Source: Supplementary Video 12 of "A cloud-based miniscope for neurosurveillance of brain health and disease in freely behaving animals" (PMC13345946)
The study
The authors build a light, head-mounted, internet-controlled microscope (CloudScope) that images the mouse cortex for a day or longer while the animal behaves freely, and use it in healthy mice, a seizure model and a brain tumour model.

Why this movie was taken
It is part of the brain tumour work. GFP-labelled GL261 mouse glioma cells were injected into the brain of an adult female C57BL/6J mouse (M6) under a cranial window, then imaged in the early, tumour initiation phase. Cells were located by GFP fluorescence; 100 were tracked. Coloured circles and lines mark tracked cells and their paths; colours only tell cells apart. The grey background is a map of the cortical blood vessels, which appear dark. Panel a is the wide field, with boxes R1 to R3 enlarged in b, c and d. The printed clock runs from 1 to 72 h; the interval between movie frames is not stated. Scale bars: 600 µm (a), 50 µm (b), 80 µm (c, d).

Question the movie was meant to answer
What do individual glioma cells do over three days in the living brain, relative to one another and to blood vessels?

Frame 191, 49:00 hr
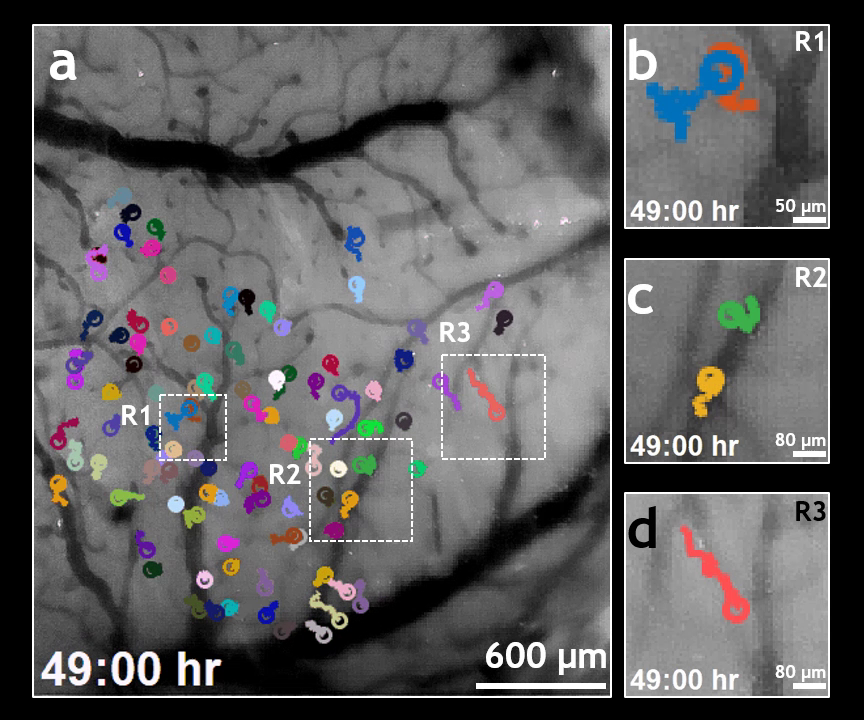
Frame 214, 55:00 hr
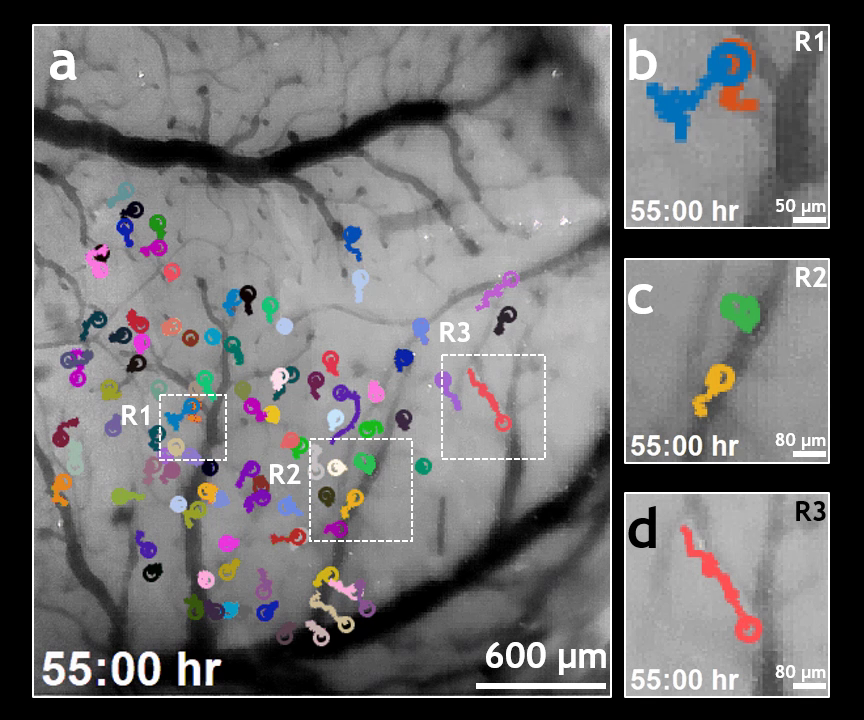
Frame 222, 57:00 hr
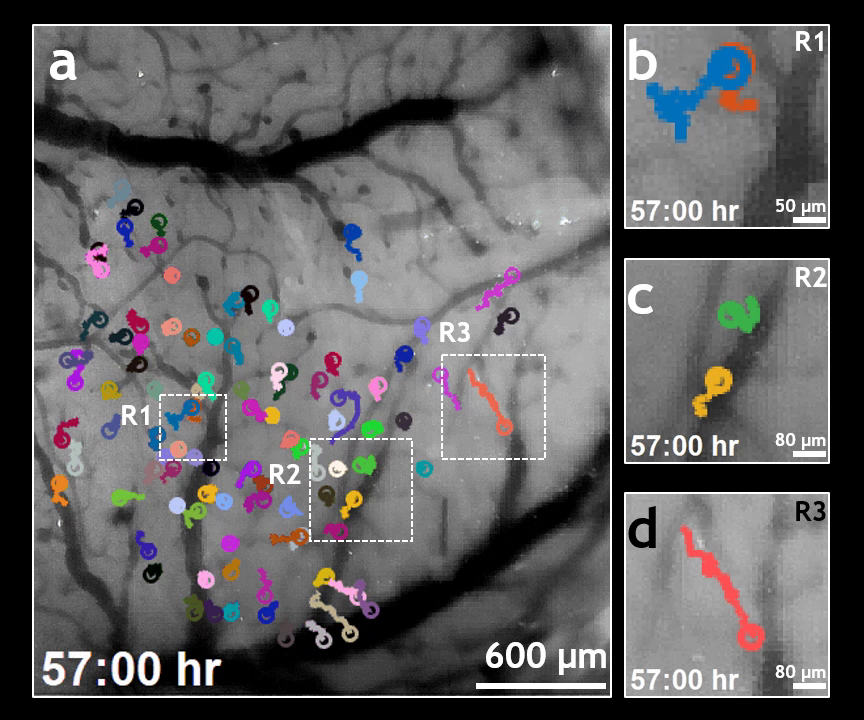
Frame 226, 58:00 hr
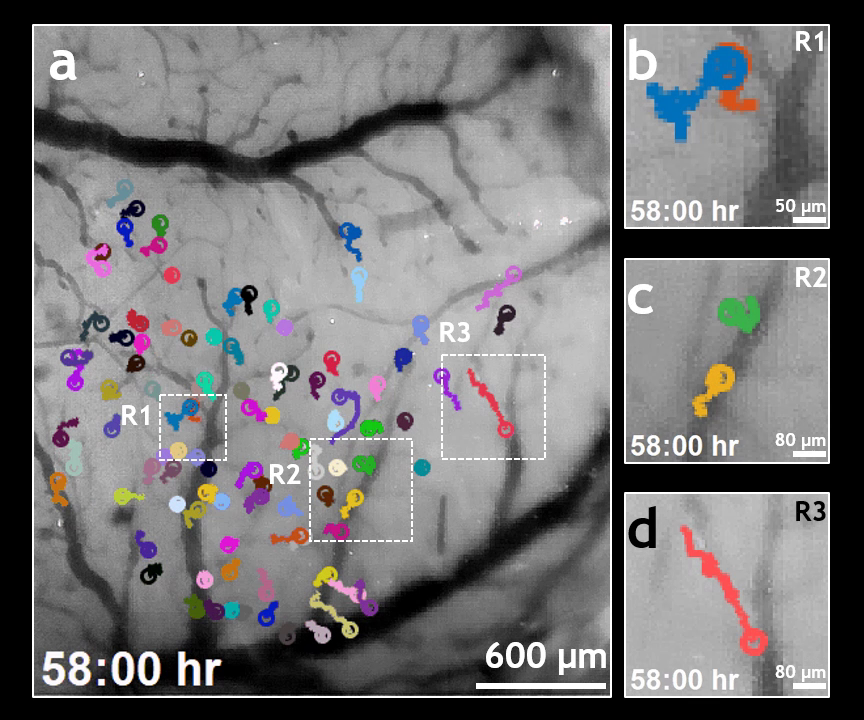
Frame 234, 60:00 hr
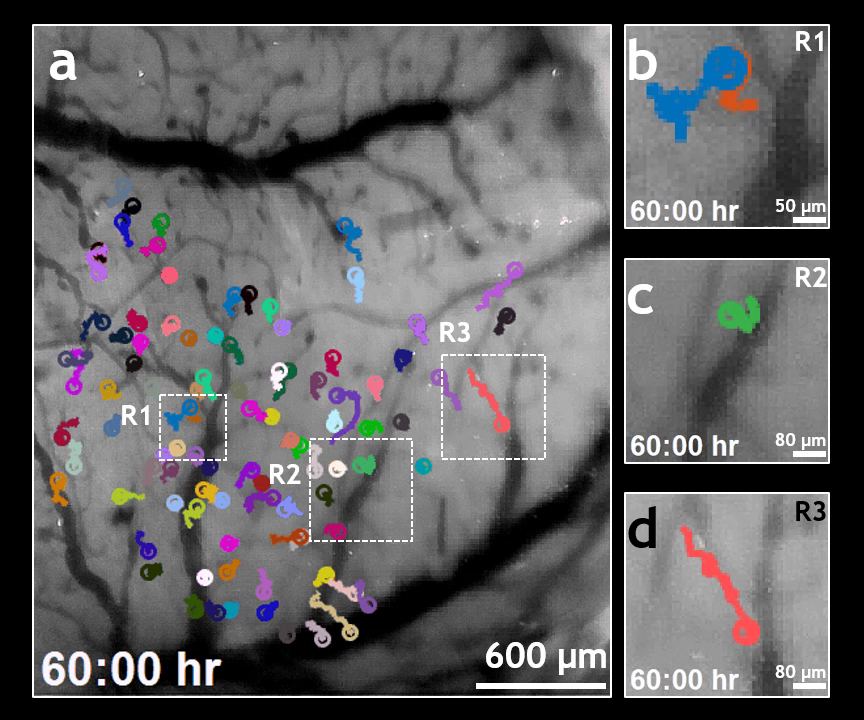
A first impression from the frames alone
The R1 cells move as one for 23 h: association, engulfment or tracker capture. Seen: the cell farther from the vessel first drifts away until about 41 h, reverses, crosses about 100 µm, and then its marker stays over its partner with shared wobble. Such tight co-movement is more than a shared niche requires. Inference: the cells may adhere, one may be engulfed, or both tracks may have locked onto a single fluorescent object after one cell was lost. The reversal before approach is also compatible with late onset of an attractive cue.

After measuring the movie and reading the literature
Two cell markers overlap on one bright clump
In one mouse, the marker of a small tumour cell closes about 100 µm onto a brighter clump and stays within 17 µm of its marker for 23 h, but the two do not move in step, and marker-free images suggest the marker reached the clump ahead of the visible cell.

Two limits come first. No marker-free GFP movie covers 50-72 h, so whether one or two bodies exist after contact cannot be tested. And the late co-movement came out against the finding: blue and orange step correlations are 0.37 and 0.20 (22 steps, p = 0.09 and 0.38), no higher than before they met, while each follows other tracks in the field at 0.45-0.78. The shared wobble is thus mainly a field effect, compatible with residual registration.

What is seen, in 1 pair: the markers are 104-109 µm apart at 41-42 h, 41 µm at 48 h and 5 µm at 49 h, the last step of blue being 31 µm. During 50-72 h they are within 5 µm in 13 of 23 hours, and more than 8.5 µm apart in 8, maximum 17 µm. They overlap, but they are not identical. Occlusion makes the late orange position uncertain.

Video 14 shows GFP without markers in the same mouse. Registered by vessels and aligned in time with 25 tracks outside R1, it begins at clock 27 h (24-29 h), in reasonable agreement with the paper's D2-D3. Orange lies on or beside a bright body 45-64 µm wide; small objects are 21-41 µm. This suggests a clump, though blur and saturation may inflate it. Taking a 25 h start, blue sits within 21 µm of a GFP peak in 20 of 20 hours to 44 h, then at 28-41 µm in 4 of 4 hours from 45 to 48 h, no better than random positions (median 30 µm). In the GFP, the small object dims, is faint for about four hours, and a compact lobe then brightens beside the clump until the gap closes at about 22.75 h of Video 14.

The best reading, inferred, is that a visible body or succession of bodies met the clump in projection, while the blue marker left its object early and then both markers lay on one unresolved bright patch. Fig. 5a stills at 48 and 72 h show a single patch. Adhesion, depth overlap, fusion, tracker mechanism and an attractive cue are all untested.

The paper already names this pair as merging, plots both cells to 72 h and shows a second example in another mouse; Fig. 6a shows the same GFP field at too low magnification to decide. I found no tracking method in the passages read. What remains is a caution about one pair: its post-contact speeds may not be independent single-cell measurements.

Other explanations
Real approach of the same cell, joining the clump: about 50% (not exclusive with the best account). For: faint signal in the corridor moves toward the clump and a lobe joins it. Against: peak following broke at 18 h; the lobe brightened within 15-20 min with no matching whole-field sharpness change (20.6 to 22.2), so it may be another cell rising into focus.
Adhesion within an aggregate: about 30%. Plausible biology; 0 direct tests.
Separation in depth: about 25%. Widefield has no depth information; 0 tests.
Fusion or engulfment: about 5%. Intensity test unusable because the display saturates.
Late attractive cue: about 5%. One reversal in one cell; the clump's apparent edge also spread toward the cell over those hours, with blur as a confounder.
Co-movement as evidence of a link: not supported.

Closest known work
Nearest: PMC13345946 (source, opened): same pair and movie, already called merging. Left as new: only the checks that the late marker approach is not matched to a GFP peak (4 of 4 hours) and that late co-movement is not above field jitter.
PMC6375955 (opened, passages): intravital 3D tracking of H2B-Dendra2 glioma cells; resolves depth and reports individual and stream-like invasion; the passages read show no two-track merger.
PMC7590168 (opened, passages): review of homotypic and heterotypic glioma cell fusion in vitro and in vivo; makes fusion possible in principle, no comparable live event in the passages read.
PMC11095212 and PMC9232499 (search openings only): oncostreams, a different multicellular structure.

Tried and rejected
Shared wobble as attachment: not supported. My own first claim that both tracks share one centroid: weakened by 8 of 23 hours above 8.5 µm and non-significant late step correlation. First registration failed at a scale bound, replaced by an affine fit. A wrong R1 box edge in a check was fixed; time alignment was then repeated without R1. Alignment by the R1 pair alone was unhelpful: orange is insensitive and blue contrast peaks at a 43 h start. Per-bin best hours scattered from 28 to 37 and then 72. The small-object lag fit favoured 22 h but used a stuck track, so it was dropped. Combined GFP intensity as a fusion test: unusable, saturated. Splice or refocus at the lobe's brightening: looked for, not seen.

